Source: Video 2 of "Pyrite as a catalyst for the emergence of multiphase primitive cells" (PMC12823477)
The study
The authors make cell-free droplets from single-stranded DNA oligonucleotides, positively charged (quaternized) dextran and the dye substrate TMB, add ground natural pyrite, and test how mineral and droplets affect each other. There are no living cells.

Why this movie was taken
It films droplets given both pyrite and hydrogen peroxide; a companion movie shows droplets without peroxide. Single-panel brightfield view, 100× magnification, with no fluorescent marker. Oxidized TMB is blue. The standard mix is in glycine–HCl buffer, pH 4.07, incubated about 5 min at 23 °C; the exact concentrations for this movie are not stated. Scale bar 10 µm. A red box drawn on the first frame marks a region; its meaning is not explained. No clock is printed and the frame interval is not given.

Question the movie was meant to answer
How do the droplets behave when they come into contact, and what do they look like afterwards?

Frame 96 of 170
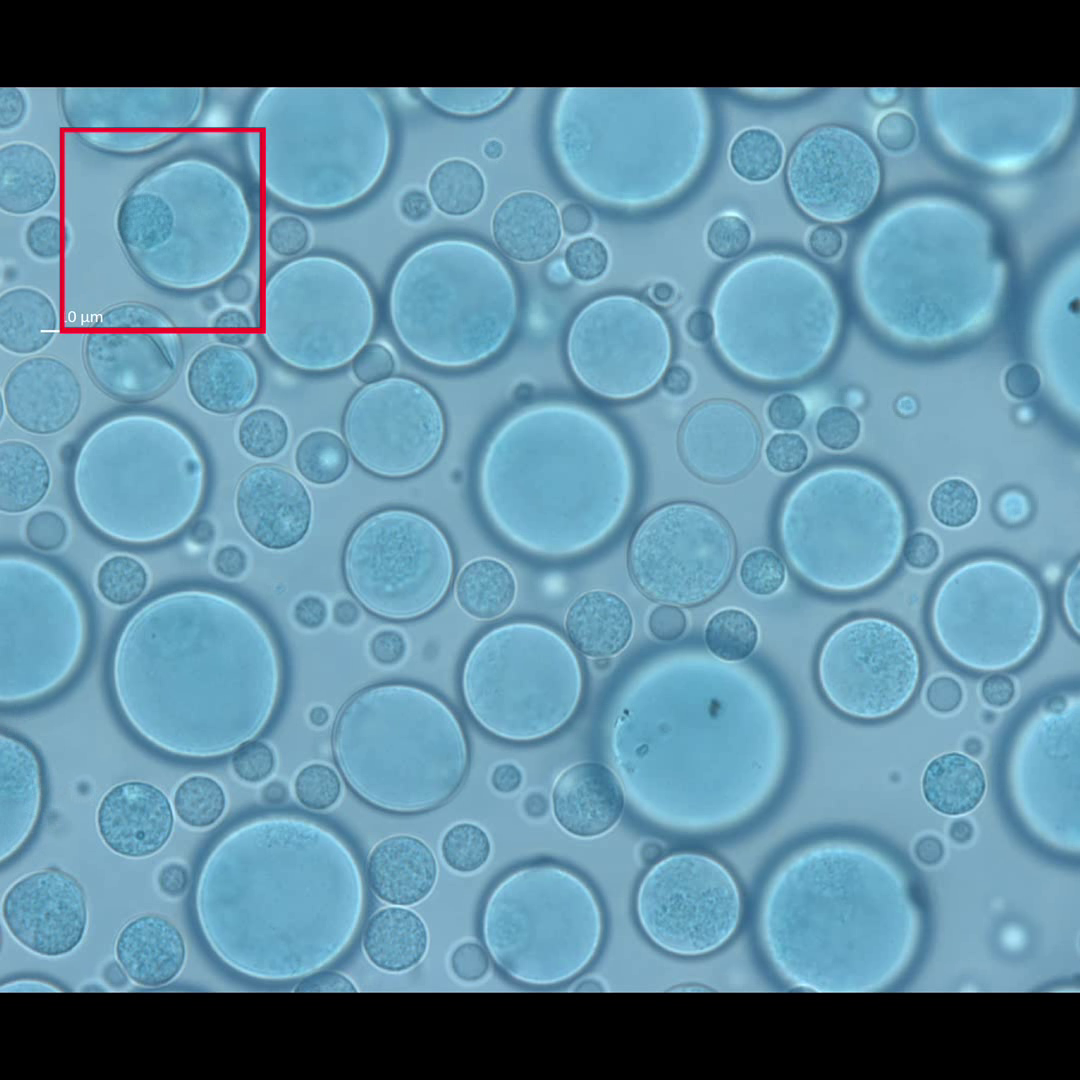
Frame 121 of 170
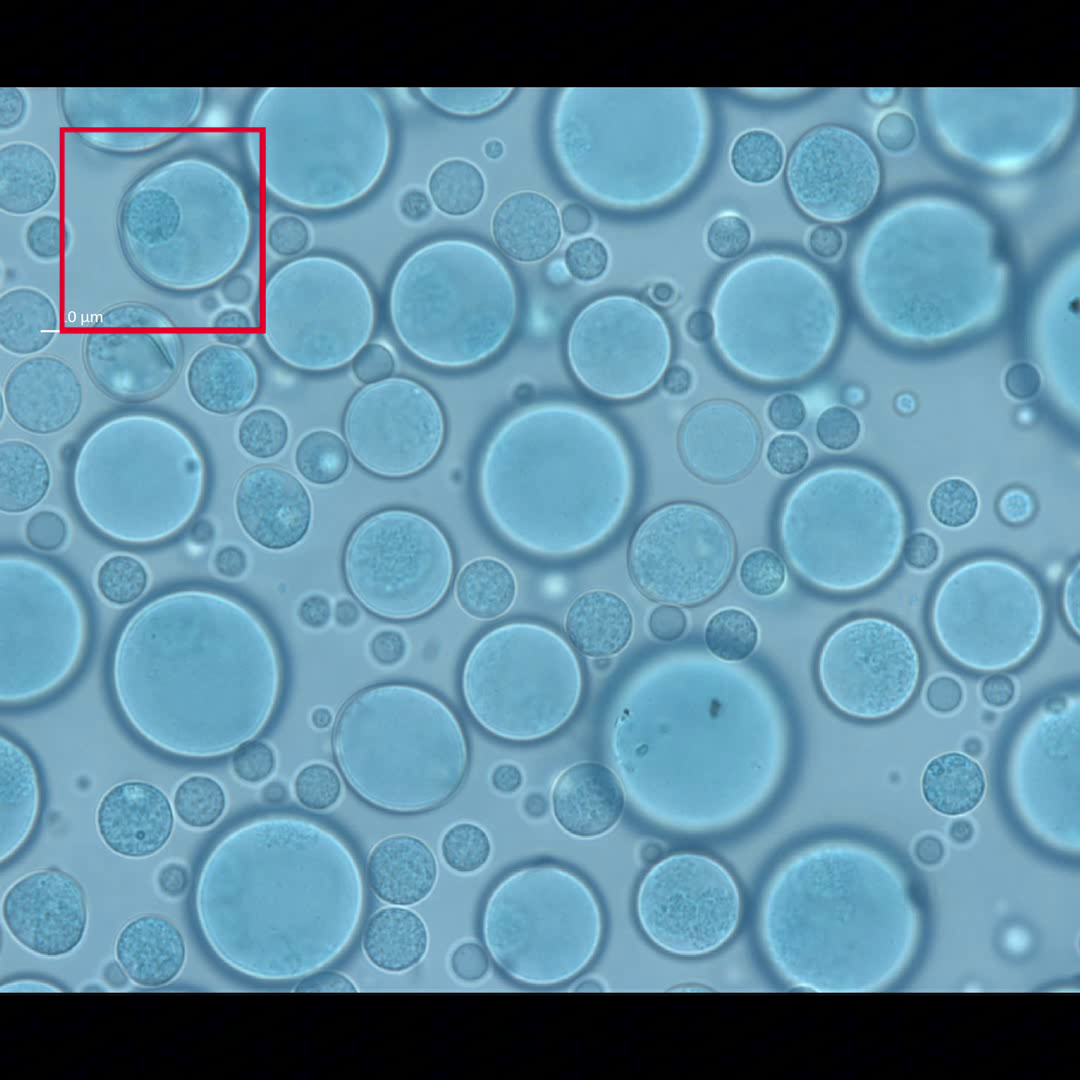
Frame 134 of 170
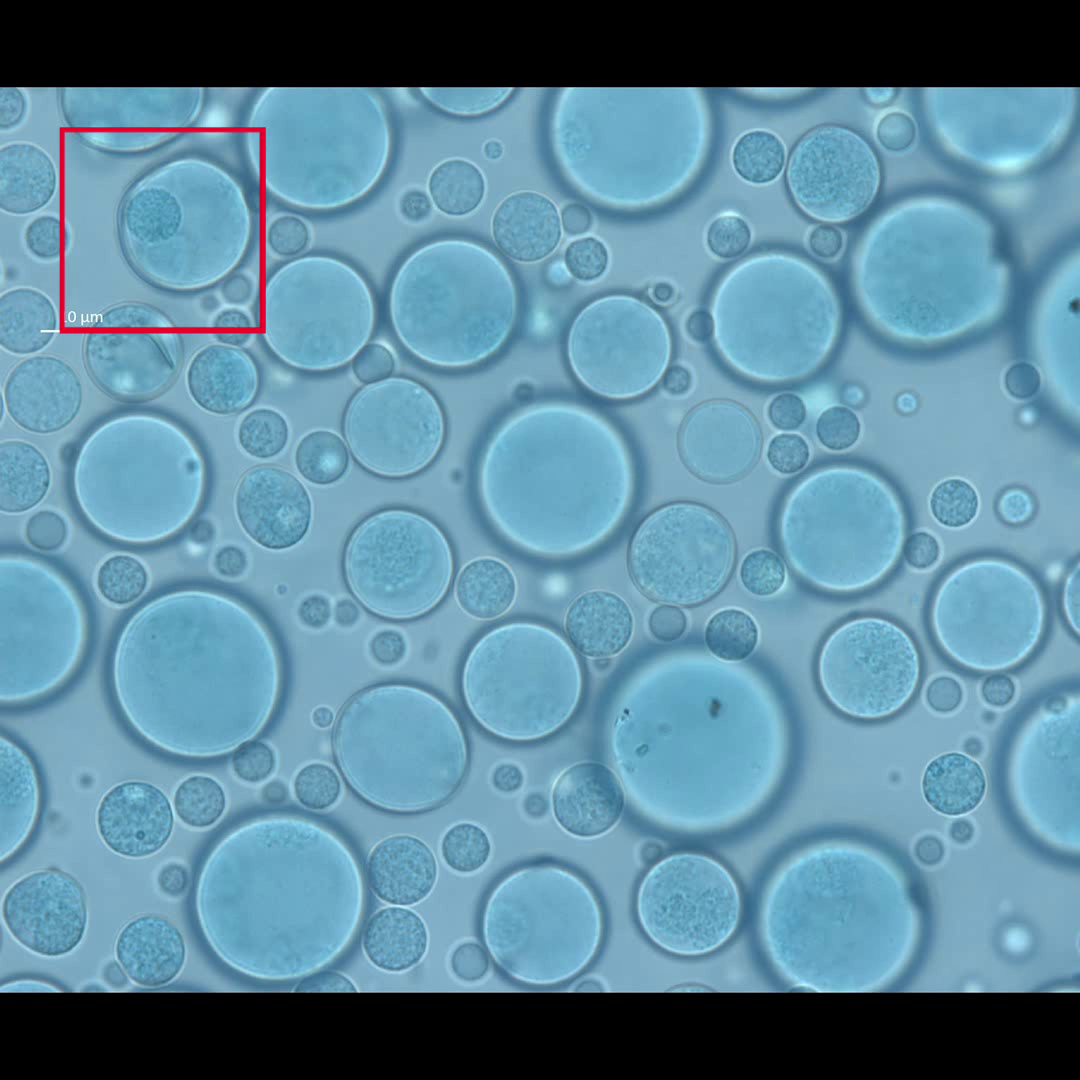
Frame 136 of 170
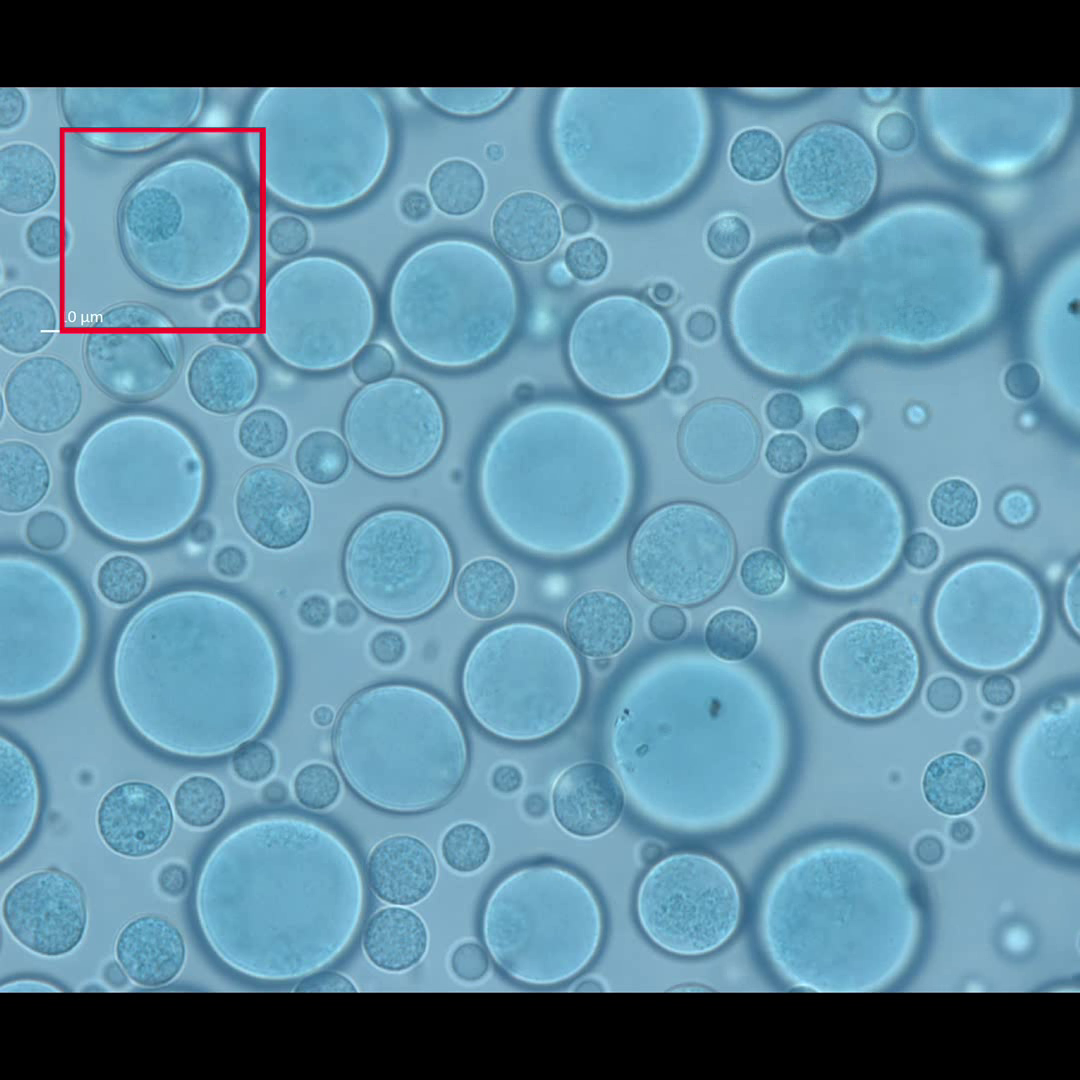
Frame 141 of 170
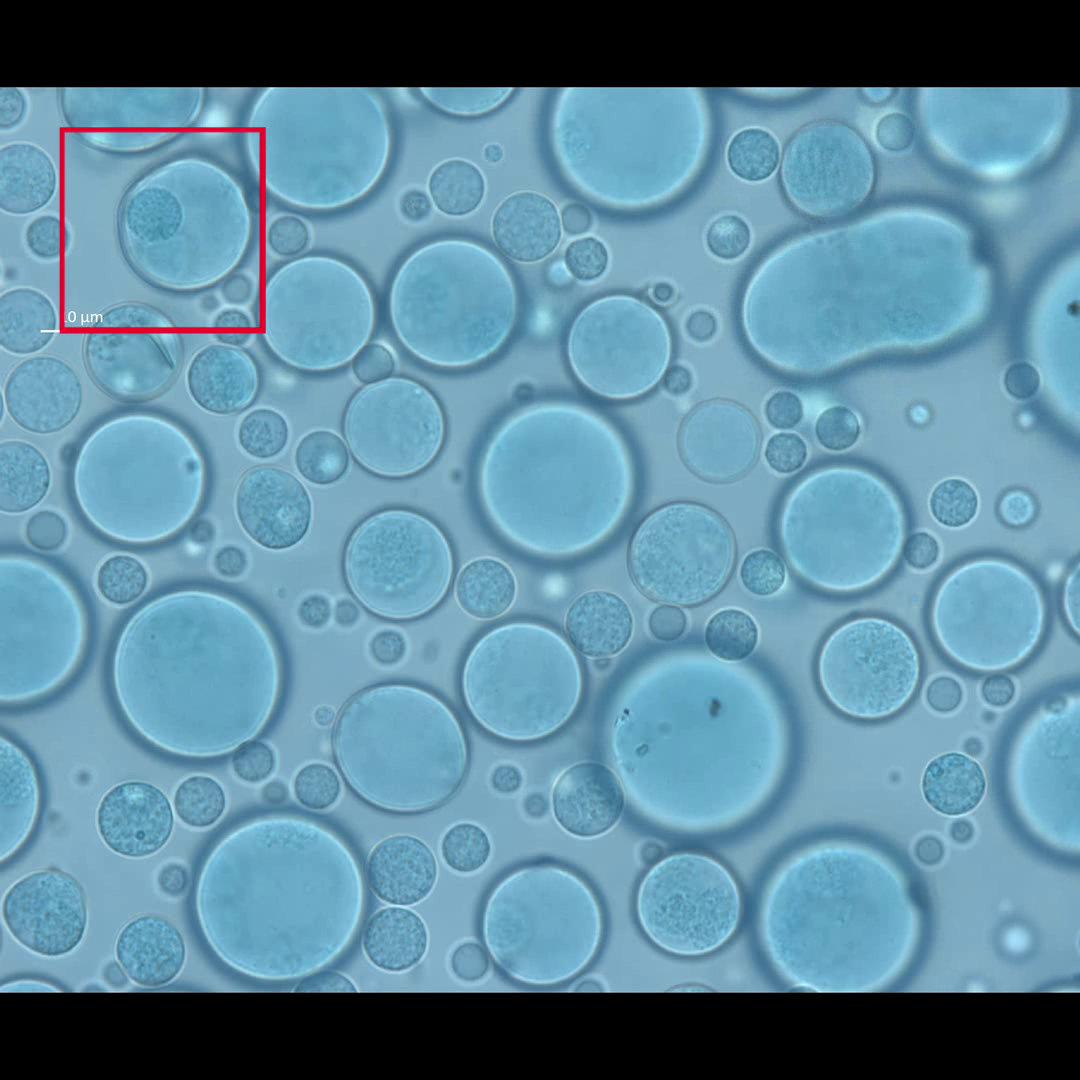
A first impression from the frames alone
A swallowed droplet persists as a sharp granular disc inside its host. The outlines join at about frame 76 and the small droplet is almost fully inside by about frame 88. Its material then stays as a sharp-edged granular disc to the last frame, with almost no inward drift. The shared outer outline smooths meanwhile. Simple miscible coacervates normally blur into each other after fusion. A lasting edge suggests a second condensed phase or gelled core with its own boundary tension, perhaps DNA bound by cationic oxidized TMB. The host already held a similar faint patch, so patches may record earlier fusions. Such compartments inside droplets are not described in the background. Partial engulfment, or a droplet lying above or below the host, is not fully excluded.

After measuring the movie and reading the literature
Swallowed droplet stays whole inside its host
In one merger a small grainy blue droplet is drawn into a larger one and stays a sharp-edged ball for about two seconds, an event the paper itself shows and explains, although most other mergers in the same movie leave only blurred patches or nothing visible.

Limits first. The movie cannot show depth, composition or material state, so the tests that would settle the mechanism (z-stack, two dyes, bleaching across this edge) cannot be run. The sharp disc is also not the usual outcome here. Of four clear mergers of a granular droplet with a larger one, one gives it; the other three leave soft granular patches. Three more small droplets at the edge of large hosts vanish leaving no disc, whether by uptake or by leaving focus.

The named event itself is real. A small grainy droplet joins a host about 16 µm wide between frames 75 and 76 and lies within the common outline by frames 84-88. It remains a dark round disc to the last frame: radius 28 to 27 px, about 7 µm across, 17-21 grey levels darker than the host and clearly more textured. Its edge score dips and recovers, and never nears the 4-5 of disc-free host.

Two details need correcting. The disc does drift inward, by about 2.8 µm, slowing to rest. And the image changes only about every fifth frame, so the record is about 20 images spanning roughly 2 s by the paper's labels. Lasting stability is not shown by this movie.

In the no-peroxide control the one boxed fusion relaxes to a smooth droplet. The disc shrunk to the control's size is still found by the same measure, so its absence there is informative, for one fusion.

The best reading is that this small droplet already differed from its host, being grainy before contact, and that the outer surfaces merged while the contents did not mix. Mere overlap is unlikely because the host outline bulges and relaxes with it, though other small droplets in the movie do overlap hosts. Whether the core is a true second phase or only slow to mix is open, and the role of oxidized TMB is inferred.

All of this is the paper's own result. Section 3.3 states that smaller droplets remain stably within larger ones and cites this movie. Figure 3C is this pair; Figure 4 gives bleaching, 71% against more than 96% recovery; Figure 5 draws the mechanism. All five figures were viewed; the image of Figure S1 would not open. The nearest outside work opened, PMC11063173, reports nested, slow-mixing DNA coacervates in another chemistry.

What remains new is small: the drift, and the uneven outcome between mergers, which the passages read do not count. Low interest.

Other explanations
Shares add to 100% with the 85% above. 
1) Partial engulfment, the droplet seated on the upper or lower host surface: about 9%. For: single focal plane, disc stays near one side. Against: host material is visible all round it in late frames. 
2) Mere overlap above or below the host: about 5%. For: the droplet changes focus at frame 76, and other small droplets do overlap large hosts in this movie with their rims intact. Against: here the host outline bulges and relaxes with it and the separate outer rim goes. 
3) Compression or repeated frames freezing a fading disc: about 1%. Against: the disc moves between refreshed images.
Needed tests that cannot be run here: z-stack, two-dye fusion, bleaching across this disc's edge, longer filming.

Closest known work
PMC12823477 (opened): same event, same movie, same explanation. Left over: the disc's 2.8 µm drift and the 1-of-4 count, both small details. 
PMC11063173 (opened in passages): nearest outside paper; DNA coacervates engulf one another and some core-shell forms persist after 11 days. Same: slow mixing of nested DNA droplets. Differs: base-pairing chemistry, no mineral, peroxide or TMB, far longer times. 
PMC7492283 (opened in passages): immiscible arginine and lysine condensates with about 100-fold viscosity difference; other chemistry. 
PMC9828839, PMC12232295, PMC12462745 (not opened, abstracts from search only): multiphase coacervates under other controls.

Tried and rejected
Dropped: 'older patches fade while new ones stay sharp'. In a fixed mask the host's older patch loses texture (6.4 at frame 88 to 3.7 at 170), but it was 5.5 before fusion; a search meant to follow it locked onto the host border instead, and by eye a faint outline survives to frame 170. The triple merger's edge score falls (9.5 to 6.3) while the first pair's rises (7.3 to 9.1), and those fits wander, so they are not used as sizes. 
Discarded: the first control measurement, centred on the wrong spot (redone), and host diameters from frames carrying the red box. Before fusion (frame 20) the control's circle score is 8.1, found next to the bright contact spot, not an internal disc.

